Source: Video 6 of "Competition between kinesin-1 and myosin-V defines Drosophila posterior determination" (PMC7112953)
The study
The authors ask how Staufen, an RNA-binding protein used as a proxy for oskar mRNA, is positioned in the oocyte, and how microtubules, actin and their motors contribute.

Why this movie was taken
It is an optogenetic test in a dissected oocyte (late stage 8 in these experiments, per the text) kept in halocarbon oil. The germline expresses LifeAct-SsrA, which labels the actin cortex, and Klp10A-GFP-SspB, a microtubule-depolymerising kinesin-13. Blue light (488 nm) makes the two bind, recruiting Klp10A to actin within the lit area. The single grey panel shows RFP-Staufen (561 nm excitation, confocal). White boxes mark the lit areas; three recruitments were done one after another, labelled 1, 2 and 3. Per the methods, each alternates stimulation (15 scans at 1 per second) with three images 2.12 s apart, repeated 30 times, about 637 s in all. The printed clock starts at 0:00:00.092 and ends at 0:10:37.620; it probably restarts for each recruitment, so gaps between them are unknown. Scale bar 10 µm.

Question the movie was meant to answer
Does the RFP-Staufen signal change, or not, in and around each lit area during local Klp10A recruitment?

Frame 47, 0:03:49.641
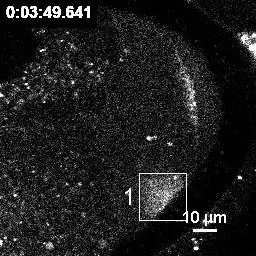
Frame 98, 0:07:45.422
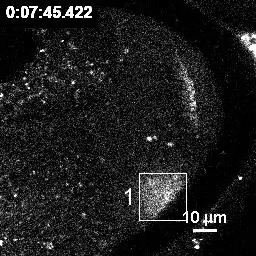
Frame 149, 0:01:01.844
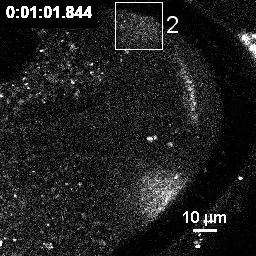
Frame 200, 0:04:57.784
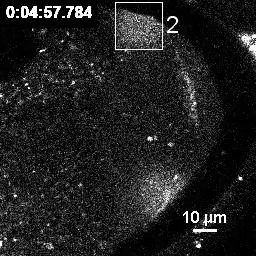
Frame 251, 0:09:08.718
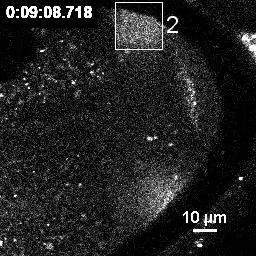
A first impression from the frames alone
A cortical strip forms in area 1 and outlasts the cytoplasmic glow beside it. Seen: the gain is uneven and weighted to the oocyte's outer edge while lit. After the light moves away, the deeper glow thins and spreads while the edge strip remains through the third recruitment, so it stands out more with time. Established knowledge: actin and myosin V can hold oskar RNPs at the cortex and kinesin-1 removes them along microtubules. Inference: the strip is the part of the signal most like Staufen captured after local microtubule loss, and its persistence suggests that it does not need continuing recruitment. A light-made product bound to cortical actin remains possible.

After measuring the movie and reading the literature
Faint cell-edge rim fades slightly slower than glow
At one of two lit cell edges in one fly egg cell, a faint rim was still there at least 21 minutes after the light moved away and had faded a little less than the glow beside it, while the second edge showed no such change and the rim in the paper's other egg cell was gone after 30 minutes in the dark.

The test this claim most needs, the same light in oocytes without RFP-Staufen, is not in these movies; nor are loss of myosin V, microtubule regrowth or the Klp10A channel. The repeats that could be tested mostly went against persistence as a general rule. Slower fading of the rim appears at 1 of 2 lit cortical sites, in one oocyte.

When blue light recruits the microtubule-depolymerising kinesin Klp10A to actin at the oocyte's side, red Staufen signal rises in the lit square. In area 1 the edge gains more than the cytoplasm beside it, from 0.69 to about 1.0 of its level. After the light moves away the rim is still visible at least 21 minutes later. All parts fade, and cortex-side signal fades a little less: the brightest band near the edge keeps 79%, the plateau 72%, deeper ooplasm 66%, and the peak-to-plateau ratio goes from 1.19 to 1.30, rising in all three arc thirds. In-plane spreading against a closed wall would leave edge-to-plateau near 1.04.

This is fragile. One way of drawing the edge shows no change. Of 27 settings, 18 show a rise, 7 are unclear and 2 show a fall. The change is graded from deep ooplasm to cortex, and the narrow peak does not grow over the cytoplasm immediately behind it. The glow persists as well, so the strip does not simply outlast it.

Area 2 shows no change after its light stops. Videos 4 and 5, one oocyte, form a sharper rim under light, but it is gone after 30 minutes of darkness, as the paper says. The paper plots the cortical peak under light (Fig. 4E) but not its release. Area 1 stays at 88 grey levels, against 28-43 before light: slow or incomplete return in the time shown, not proof against reversibility.

Captured Staufen is the leading reading, because the rise needs Klp10A and is nearly absent when colcemid removes microtubules. A red product of Klp10A-GFP is not excluded: each square fills evenly, surroundings show no depletion beyond bleaching, signal spreads nearly conserved, and the no-Klp10A control lacks GFP. Colcemid, Video 2 and the 30-minute reversal speak against it.

What is left as new is one slow, slightly edge-weighted return. A dark-recovery series with the green channel, with and without RFP-Staufen, would settle it.

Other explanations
(1) Light-made red product of Klp10A-GFP, partly bound to cortical actin: about 25%. For: the glow fills each of 3 boxes, including mid-ooplasm box 3; no depletion beyond bleaching around box 1 (rest of oocyte 40 -> 31, unlit nurse cells 46 -> 35); after the light, summed signal around area 1 is nearly conserved (436k -> 416k) while the box loses 15%, so it spreads; a weak line (52 vs 42-44) on the unlit anterior boundary, though the dorsal part of that boundary already showed a line at the start (45 vs 37); blue light turns GFP red in fly neurons; the no-Klp10A control lacks GFP, so cannot test this. Against: colcemid oocytes barely rise; no red glow in Video 2, with detector settings unknown; the 30-min reversal does not fit a stable product; one paper saw no red product of EGFP with 488 nm alone.
(2) Geometry, drift or focus, including out-of-plane spreading, which is not modelled: about 20%. For: the edge moves 0.4-0.7 px and 9 of 27 settings do not show the rise. Against: the position-following peak does.
(3) Slower bleaching at the edge or remaining local Klp10A activity: about 5%; not testable with one channel.

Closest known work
PMC7112953 (source, opened) is nearest: same light-induced cortical accumulation, called reversible. What is left as new is only that in one area of one oocyte the return is slow and slightly slower at the edge. PMC13692671 (opened by keyword): model of oskar-Staufen binding and removal at the cortex; no light-induced site in the passages found. PMC4575167 (opened by keyword): blue light turns GCaMP and mCD8-GFP red in fly neurons; the converted GCaMP was stable for 1 h in HEK cells. PMC7405548 (opened by keyword): chemistry of GFP redding. PMC4493561 (opened by keyword): GFP converted at 405 nm, none with 488 nm alone. PMC8046350, PMC8064586, PMC5643094 (titles and openings only): anchoring and delivery of oskar, not release after light.

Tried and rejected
Global-threshold distance maps: contaminated by the box outline for area 1 and failed for Videos 4-5; replaced by local edges. Signal rise within image triplets as a test of light-only production: inconclusive, because box and reference bleach differently. First diffusion model: edge blur errors, rebuilt. Growth of the narrow peak over the adjacent 3-5 µm: rejected. Single-edge re-test: no change, which led to the 27-setting sweep. The earlier statement that a third of the arc has no rim is withdrawn: the peak-following measure finds it weakly there too, 1.12 -> 1.26. The unlit flank control is weak, since its edge fit moved by 2 px. The peak-following measure was not run on area 2. Absence of RFP-Staufen or Klp10A, myosin V loss and oskar RNA cannot be tested in these movies.

